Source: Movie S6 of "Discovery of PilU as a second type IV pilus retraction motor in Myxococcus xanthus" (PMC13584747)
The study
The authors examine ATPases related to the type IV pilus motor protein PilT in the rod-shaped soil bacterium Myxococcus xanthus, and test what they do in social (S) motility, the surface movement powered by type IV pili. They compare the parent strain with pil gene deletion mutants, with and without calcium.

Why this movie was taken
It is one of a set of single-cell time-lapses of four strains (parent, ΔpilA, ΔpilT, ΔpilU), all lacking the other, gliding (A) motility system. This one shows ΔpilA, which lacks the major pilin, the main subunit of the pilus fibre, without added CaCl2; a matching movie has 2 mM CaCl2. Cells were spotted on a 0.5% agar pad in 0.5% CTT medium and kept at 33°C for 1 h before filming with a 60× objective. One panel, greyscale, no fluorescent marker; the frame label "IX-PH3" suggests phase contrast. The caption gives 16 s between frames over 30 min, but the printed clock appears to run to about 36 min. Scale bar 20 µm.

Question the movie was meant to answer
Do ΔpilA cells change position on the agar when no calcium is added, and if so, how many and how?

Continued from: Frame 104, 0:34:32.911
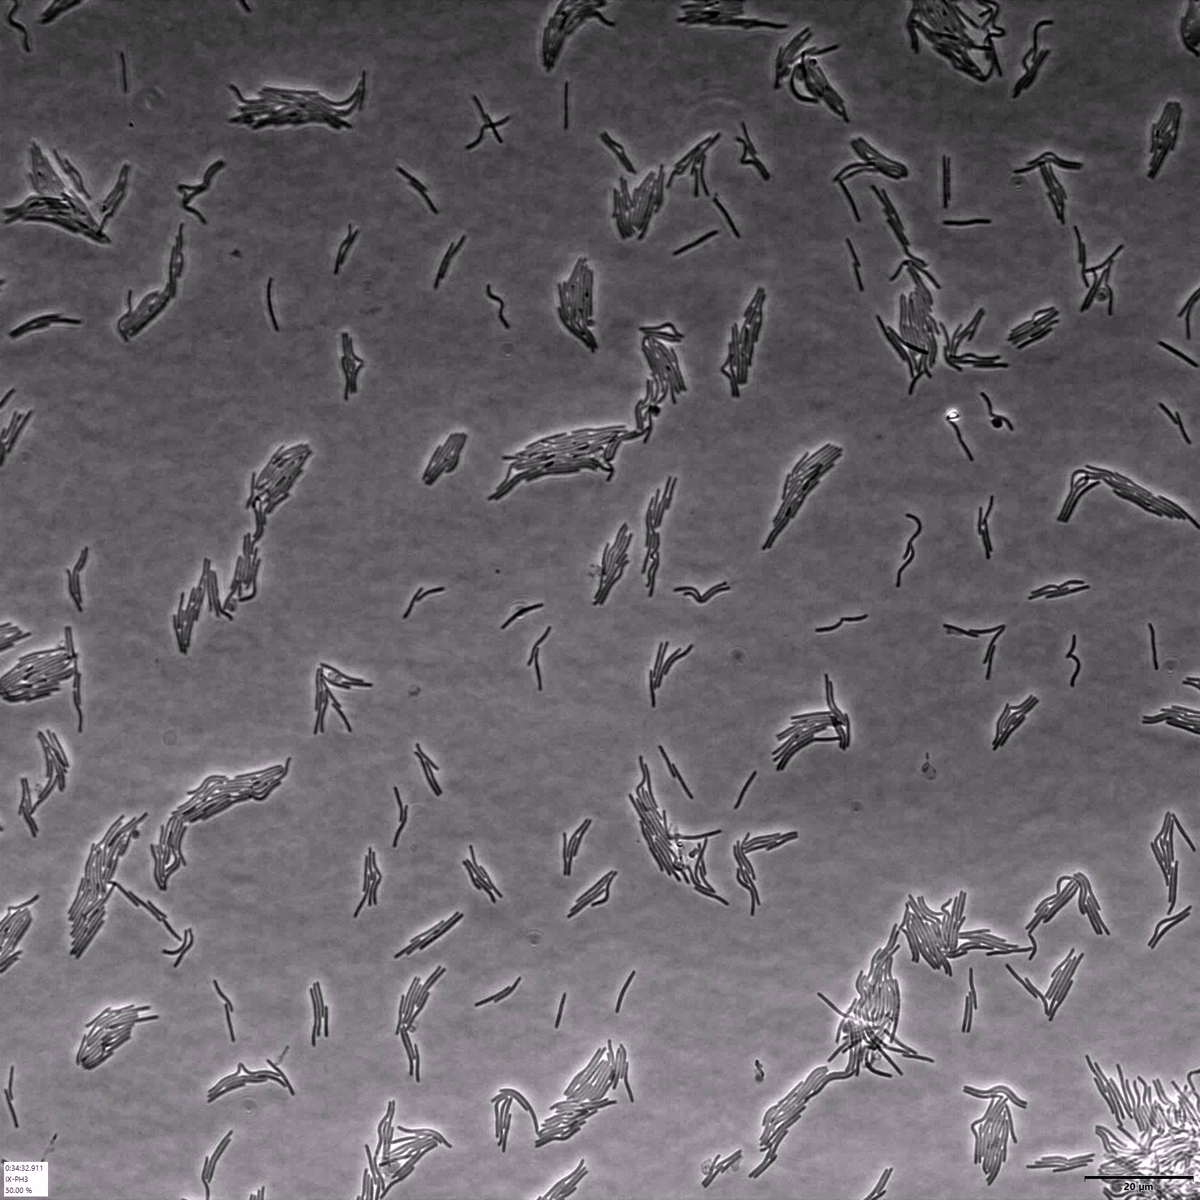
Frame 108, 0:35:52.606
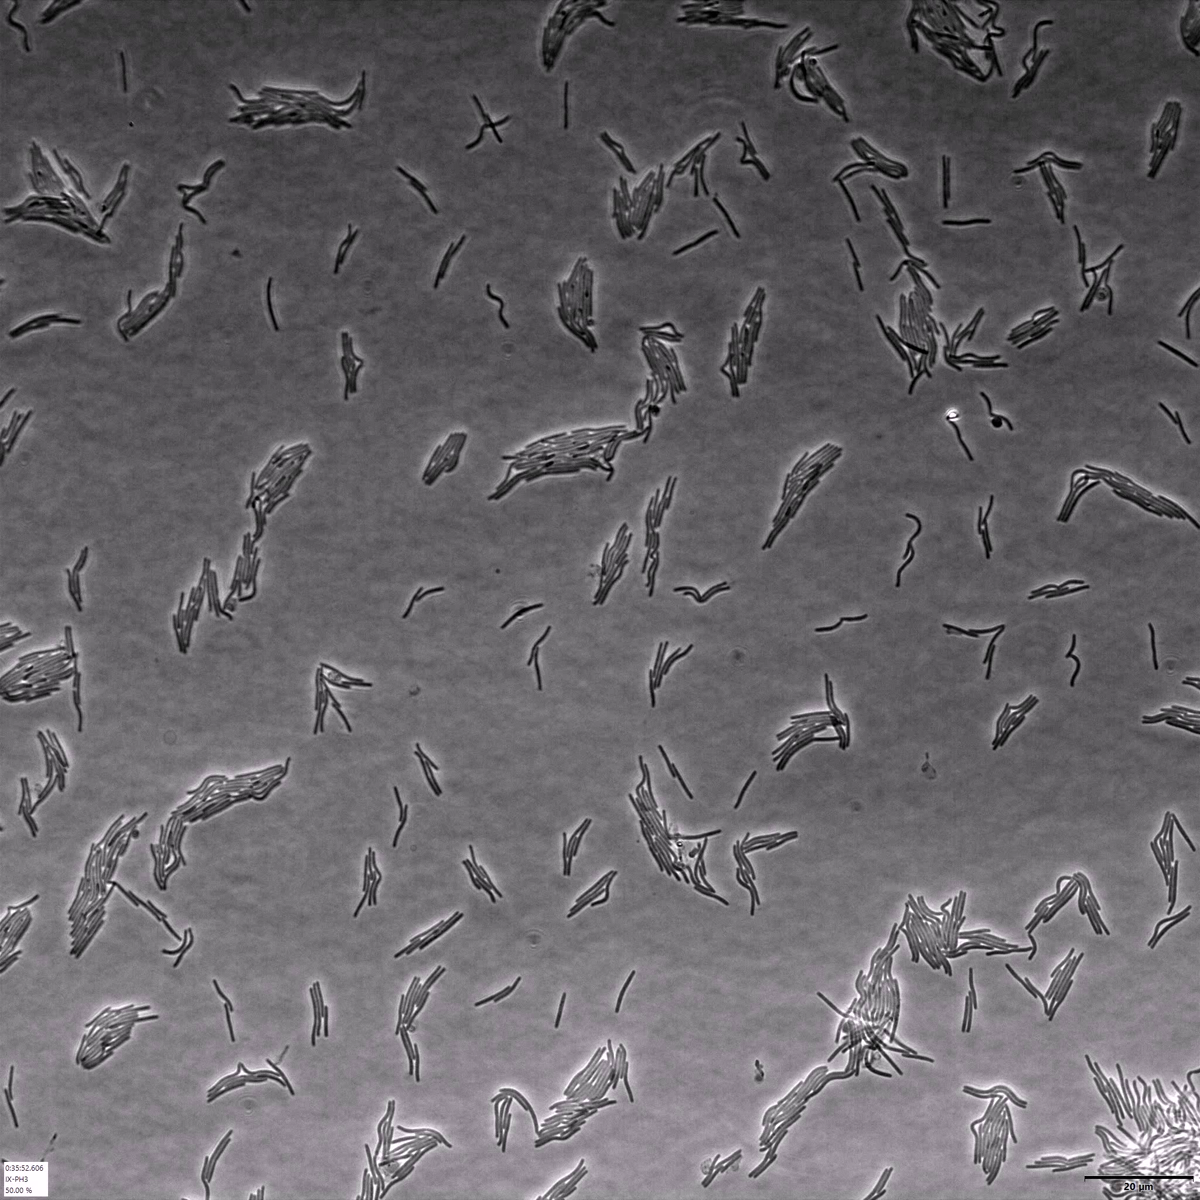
The ΔpilA cells still do not travel over the last 80 s. Lone rods, V-shaped pairs and rafts keep their positions, and the slipped joint in the hooked chain stays slipped, with the hook in place. Over nearly 36 minutes, the answer without added calcium is therefore zero clearly resolved cells moving across the agar, either alone or in groups. A net shift of less than one cell width caps the average speed of lone rods at about 0.015 µm per minute, tens of times below typical S-motility. Individual cells in the crowded clump could not be scored.

What displacement there is stays local and follows growth: rods have lengthened slightly, fixed-ended cells have bowed by up to about 0.5 µm, and a few sisters have sprung apart.

The simplest explanation is that without PilA there is no fibre for the retraction motors to pull on, and with gliding also disabled, no other engine takes over. Scarce exopolysaccharide, known in other pilA mutants (PMC5544727), may contribute. Low calcium alone does not explain it, because the parent strain travels readily in the matching movie without added calcium.

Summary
In S motility, PilB assembles PilA pilins into a fibre, and retraction powered by PilT pulls the cell toward whatever the fibre grips. These rods lack PilA, so any remaining motor ATPases have no fibre to act on. They also lack gliding motility.

From 0:20 to 35:52, no clearly resolved cell travelled. Lone rods stayed within about one cell width (0.5 µm; typically about 0.1 µm), so average speed was below about 0.015 µm per minute. S-motile cells elsewhere reach roughly one to several micrometres per minute.

The cells were nevertheless growing. Well-separated rods and pairs lengthened by about 7–9% per hour. Cells with fixed ends bowed outward by up to about 0.5 µm, and at roughly ten joints and raft edges, spread from about 4 to 34 minutes, bowed or end-to-end cells abruptly parted into two offset halves, most probably dividing sisters. One short rod collapsed at about 1:00–1:20; most others stayed phase-dark.

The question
No clearly resolved ΔpilA cell changed position on the agar by travelling without added calcium, alone or in a group. The only displacements were small, local and one-off, and came from growth and cell separation. The crowded corner clump could not be scored.

The matching movies narrow the cause. The parent without added calcium moves widely: about 40% of the area its cells first covered is vacated by the end, against about 1% here, so the pad and its calcium level permit S motility. ΔpilA with 2 mM calcium is equally still (about 2%), so calcium does not rescue it. The immobility therefore follows the pilA deletion, though missing fibre and scarce exopolysaccharide, both expected in pilA mutants (PMC5544727), are not separated. A complemented strain and an exopolysaccharide assay would help.

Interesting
1. Growth against fixed ends makes these cells buckle, then spring apart. Raft edges show this at about 14:50 and 21:20–22:20, a side-by-side pair at about 19:00, and the chain bridging out from a raft at about 34:20. Similar buckling and repositioning is known in *E. coli* growing between adhering poles (PMC5856753). The rearrangements are certain; division as the trigger is probable. A septum or membrane label would test it.

2. A short isolated rod near the lower edge is smooth at 0:20, knobbed by 1:20, shrinks from about 6.7 to 4.8 µm by 13:18, and becomes irregular along its length in the last minutes. It probably lost envelope integrity. The shape change is certain, its cause is not. A membrane-integrity dye and cell-wall label would test this.

3. Rafts of dozens of aligned cells exist from the start, although at the growth rate seen here one hour on the pad could hardly build them, and pilA mutants elsewhere make little exopolysaccharide. Capillary packing during spotting or clusters carried over from culture is plausible, with moderate confidence. Imaging the culture and drying spot, with exopolysaccharide staining, would test this.

